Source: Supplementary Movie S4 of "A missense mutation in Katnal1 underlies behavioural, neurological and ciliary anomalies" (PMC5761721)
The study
The authors characterise mice homozygous for Katnal1 1H, a recessive loss-of-function point mutation (leucine to valine at residue 286) in the microtubule severing enzyme KATNAL1. They examine behaviour, brain anatomy, neurons and the motile cilia that line the brain ventricles.

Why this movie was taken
It is part of the examination of motile cilia on the ependymal lining of the lateral ventricle. Brains were taken from postnatal day 2 mice and cut into 250 µm vibratome slices, and the cilia were filmed to assess beat frequency, beat pattern and appearance. This slice is from a Katnal1 1H/1H mouse; a wild-type slice was filmed for a separate movie. The image is a single greyscale panel with no fluorescent marker described. There are 235 frames of 260 by 128 pixels. No clock, label or scale bar is visible in the frames supplied, and the frame interval and scale are not stated in the text available.

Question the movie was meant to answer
What do the motile cilia on the ventricular lining of this mutant look like, and how do they move?

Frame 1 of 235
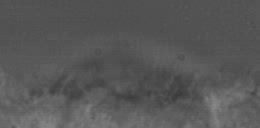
The ependymal cells lining this mutant's lateral ventricle form the border between brain tissue and the fluid-filled lumen, and tufts of motile cilia appear to project from them. The textured tissue gives way to smooth lumen along an uneven edge, where slanted dark streaks, clearest in the close-up, are probably cilia bundled into tufts; single cilia cannot be resolved. The broader dark patches may be overlapping tufts or out-of-focus tissue in this thick slice.

In multiciliated ependyma generally, each cilium is built on a 9+2 microtubule axoneme. Dynein arms slide neighbouring doublets, and the structure converts sliding into bending, so that aligned, coordinated strokes move cerebrospinal fluid along the wall. At postnatal day 2 this epithelium is still maturing (PMC5718522), so sparse or uneven tufts need not reflect the mutation.

KATNAL1 severs microtubules, so its loss could plausibly alter axoneme assembly or length, or the basal body and cytoskeletal organisation that sets cilium orientation. The movie tests whether such changes reach beat frequency, stroke shape or appearance. One frame fixes only posture: the clearest tuft leans obliquely over the surface, which could be a moment within a stroke or a resting position. The small round marks over the lumen are probably specks in the optical path: in another recording of this same wall the tissue is displaced but they keep their arrangement. They cannot report flow.

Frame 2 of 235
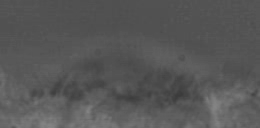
The cilia have shifted only slightly between these two frames, while the ependymal wall beneath them stayed essentially in place. The clearest tuft keeps its base but stands a little steeper, and its outer part looks shorter and more compact. The neighbouring dark patch along the wall remains two small clumps, as it already was in the first frame.

This fits a small part of a stroke, with dynein-driven sliding bending the distal shafts while the basal bodies hold the bases at the cell surface. Cilia tilting out of the focal plane would look similar, and compression could produce a change this small. Neither stroke direction nor beat frequency can be read from it, and so little displacement could reflect fine time sampling as easily as slow beating. The round mark just above the wall is probably a speck in the optical path, so its stillness says nothing about flow.

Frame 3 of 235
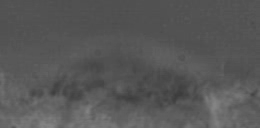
The cilia show no clear stroke over this interval; at most, a small posture change continues. The clearest tuft keeps its base and oblique lean while its outer part fades further and the dark bundle again looks more compact. A second small step the same way slightly favours distal shafts bending or tilting out of focus over random flicker, but compression blurring could still produce it.

On the far side of the largest dark patch, faint slanted streaks at the tissue edge changed slightly in contrast. These may be sparse cilia beating out of step with the first tuft, though they are too indistinct to follow.

Whether the cilia carry fluid cannot be told here, because no particle in the lumen can be followed; the round mark above the wall is probably a speck in the optical path. Nothing yet separates a mutant beat from a normal one.

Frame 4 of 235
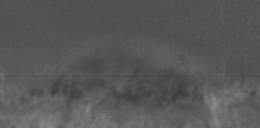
The cilia still complete no recognisable stroke, but a long oblique shaft or bundle has darkened at the lumen-facing edge of the largest dark patch, reaching out from the wall into the lumen. Dynein-driven bending has probably swung it into focus or into line with its neighbours. The wall beneath stays put, which argues against the whole slice moving. Compression banding crosses this region, but the streak is oblique and the bands are horizontal, so banding alone is unlikely to explain it.

The clearest tuft keeps its base and near enough the same lean, without obvious further fading, so the earlier two-step trend gains no support as a progressive bend. Beside it, the broader clump now looks streaked, perhaps separate bundles of shafts, while the two small clumps farther along remain distinct and may be the bases of other tufts.

Beat frequency and coordination remain unreadable over so few frames, and nothing in the lumen yet reports flow.

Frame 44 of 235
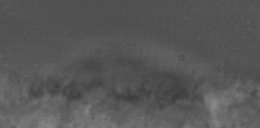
The mutant's ependymal cilia are motile: over these 40 frames shafts swing repeatedly while the wall beneath them stays fixed, as expected if dynein-driven bending moves shafts anchored by their basal bodies. The clearest example is the long oblique shaft beside the largest dark patch. It sweeps toward the bright notch in the tissue, returns, and sweeps again, passing near frames 6, 23 and 39, or about once every 16 frames. My first four frames therefore covered only a fraction of one beat, which explains their apparent stillness.

The clearest tuft has lost its crisp oblique streak and is now a broader, more upright patch, so its earlier lean was a moment in the stroke and not a fixed resting posture. The small clumps beside it now form a taller patch with faint projections toward the lumen, suggesting they were the bases of another tuft.

The tufts keep their places along the wall, so the ciliated pattern looks stable. That long shaft is straight on its way toward the notch, which would suit a power stroke, but no tracer shows which way fluid moves. Without a frame interval, nothing here shows whether the beat is abnormal.

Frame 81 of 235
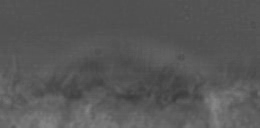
The ependymal tufts are still anchored along the same stretch of wall and keep beating. The long shaft beside the largest dark patch passes twice more, near frames 57 and 73, so its rhythm of about 16 to 18 frames holds. Toward the opposite end, the two compact dark clumps have given way to a fainter, slanted band, so the taller patch I described earlier was a passing arrangement of shafts. Shafts that spread apart or tilt out of focus would lose contrast in this way, so the fading need not mean that cilia were lost.

Beyond that band, a thin, nearly upright streak now reaches into the lumen, probably one cilium or a narrow bundle. It stays almost upright over the last few frames because it is at the turning point of its swing; a shaft here also turned near frame 56, about 22 frames earlier. Shafts slow and reverse at such a point, so this stillness is a phase of beating.

The two rhythms differ, so these patches cannot be locked to one beat. The wall has not moved. Absolute frequency needs the frame interval, and no particle reports flow.

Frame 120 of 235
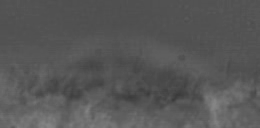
The mutant's ependymal cilia are still beating, and the ciliated stretch extends farther along the wall than the dark tufts suggested. At the end where one thin upright shaft stood, several near-parallel streaks now reach from the cell surface into the lumen. They soften and change slant over a few frames above a stationary wall, as expected of anchored shafts bent by dynein. The upright shaft is no longer distinct, which fits its having left the turning point of its swing.

At the opposite end, beyond the bright notch in the tissue, a thin dark shaft stands nearly upright, probably a cilium or narrow bundle swinging through focus. It is a repeat visit: a shaft stood at the same place near frame 97 and near frame 78 before that, so this cilium beats about once every 19 or 20 frames. Roughly parallel shafts hint at shared orientation within a patch, but cannot establish coordinated beating.

The long shaft beside the largest patch passes again near frames 89 and 105, so there is no sign of lost cilia or fading motility. Fluid flow remains untested.

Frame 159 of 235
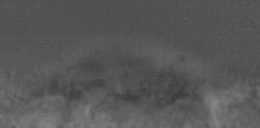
The mutant's ependymal tufts remain motile and anchored to the same stretch of wall, with no clear loss of cilia or activity. At the end where near-parallel streaks reached into the lumen, the tuft passes over the last few frames from forked, spread strands to a compact upright bundle and then fades. Anchored shafts gathering and then tilting out of focus would produce this. Meanwhile the long shaft beside the largest dark patch lies low over the wall near frame 155 and then loses its straight outline, as its sweep toward the bright notch ends and it starts to bend back. The thin shaft beyond the notch stands clear again near frames 157 and 158 and is fading by frame 159, keeping its rhythm of about 19 frames.

Just above the end tuft, a small dark speck shifts along the wall toward the main tufts, rising slightly. It is probably a ciliary tip: a thin line joins it to the tuft as it rises, and similar specks have travelled back and forth at this place since the start of the movie. A particle carried by flow would be expected to drift away. Flow therefore remains untested, and nothing here shows a mutant defect.

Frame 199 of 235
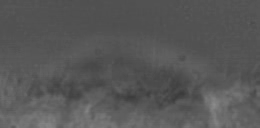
The mutant's ependymal cilia are still beating late in the movie, with no visible loss of tufts or decline in motility. At the end of the wall where the tuft had faded, shafts are distinct again. Over a few frames, a long streak appears leaning away from the main tufts, then gives way to shorter, more upright patches above a stationary base. The return of contrast supports my reading that the fading was shafts leaving focus. This is only part of a stroke: shafts at this end complete a swing about every 23 frames, so the sampling is fine enough to follow a beat, and blur and overlap are what hide the waveform of single cilia.

That streak and the neighbouring tuft briefly lean apart, forming a V. Adjacent cilia are probably at different phases, which fits the different rhythms of neighbouring patches. Their basal bodies may also not yet be aligned, which would be unsurprising at this age even without the mutation.

The long shaft beside the largest patch passes near frames 171 and 188, and the thin shaft beyond the notch stands up again near frame 196, so both keep their rhythms. No free particle shows whether fluid is moved.

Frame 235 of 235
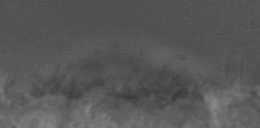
The mutant's ependymal cilia are still beating when the movie ends, so losing normal KATNAL1 function has not prevented these cells from building motile axonemes. The related enzyme KATNA1 might compensate, as the two cooperate in male germ cells (PMC10690054), but for ependyma that is a guess.

Over the largest dark patch, a curved shaft rises well above the neighbouring tufts near frame 213, and a thinner one arches over into a hook near frames 229 to 232. With the long shaft beside them, these reach about half again as far as shafts elsewhere on this wall. Unusually long cilia are therefore likely here, although a bundle, or a base out of focus on the curved wall, could exaggerate their length.

At the end of the wall where the V formed, low oblique streaks near the surface give way over the last few frames to a curved, more upright band, probably anchored shafts rising and bending. Fine strands fan from the adjacent tuft, and short streaks diverge beside the bright notch. These mixed angles again argue against tightly shared phase, without establishing that this is abnormal at this age.

Fluid transport remains untested, and a defect in beat rate would need the frame interval and a comparable wild-type recording.

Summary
In this mutant slice, ependymal cells form the wall between brain tissue and ventricular lumen and carry tufts of motile cilia. Ependymal cilia generally bend because axonemal dyneins slide doublet microtubules, while basal bodies hold their bases. Frames 1–4 show little change because they cover only a fraction of one beat. After that, beating can be followed stroke by stroke. A long shaft beside the largest dark patch sweeps toward the bright notch about every 16.5 frames, some 14 times in the movie. A thin shaft beyond the notch returns about every 19 frames, shafts at the opposite end swing about every 23, and the tuft next to them about every 26. Beating is as strong in the second half as in the first. Tufts keep their places on a stationary wall. No times in seconds can be given.

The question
The movie answers it partly. The mutant has several tufts of motile cilia with regular, back-and-forth strokes. The best-resolved shaft is straight as it sweeps toward the notch and curved on its return, with the tip lagging the base. Some shafts in the middle of the wall look unusually long: the sweeping shaft (frames 5–8, 38–40, 155), an arched one (frames 212–215) and a thin hooked one (frames 229–232) reach about half again as far as shafts elsewhere. A review of this mutant lists longer and shorter cilia, bending, bifurcation, swollen tips and altered beat frequency (PMC8369831); of these, this movie supports only greater length. Whether the beat is slow cannot be judged: the frame interval is unknown, and the wild-type movie is sampled too coarsely to follow a stroke. Its scale is also unstated, so cilium length cannot be compared directly.

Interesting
1. Patches along one wall beat at different rates, from about 16.5 to 26 frames per cycle. I am confident the rhythms differ, since individual shafts can be followed and compression refreshes come every 12 frames, which does not match. Longer cilia might be expected to beat more slowly, yet the long shaft has the fastest rhythm. Recordings of both genotypes at a known frame rate would show whether this spread belongs to the mutation or to immature ependyma.

2. The long shafts could reflect lost control of axoneme length when KATNAL1 no longer severs microtubules; that is a guess. I am moderately confident of the length, because a bundle, or a base out of focus on the curved wall, could exaggerate it. Electron microscopy or staining of axonemes in both genotypes would test it.

3. Neighbouring shafts diverge around frames 199 and 235 but looked near-parallel around frame 120. Different beat rates would make phases drift apart in this way, and basal bodies may still be aligning at this age. Basal foot staining would separate the two. Fluid flow was not tested: the round marks over the lumen are specks in the optical path, and the small moving speck near frame 159 is probably a ciliary tip. Fluorescent beads near the wall would measure flow.

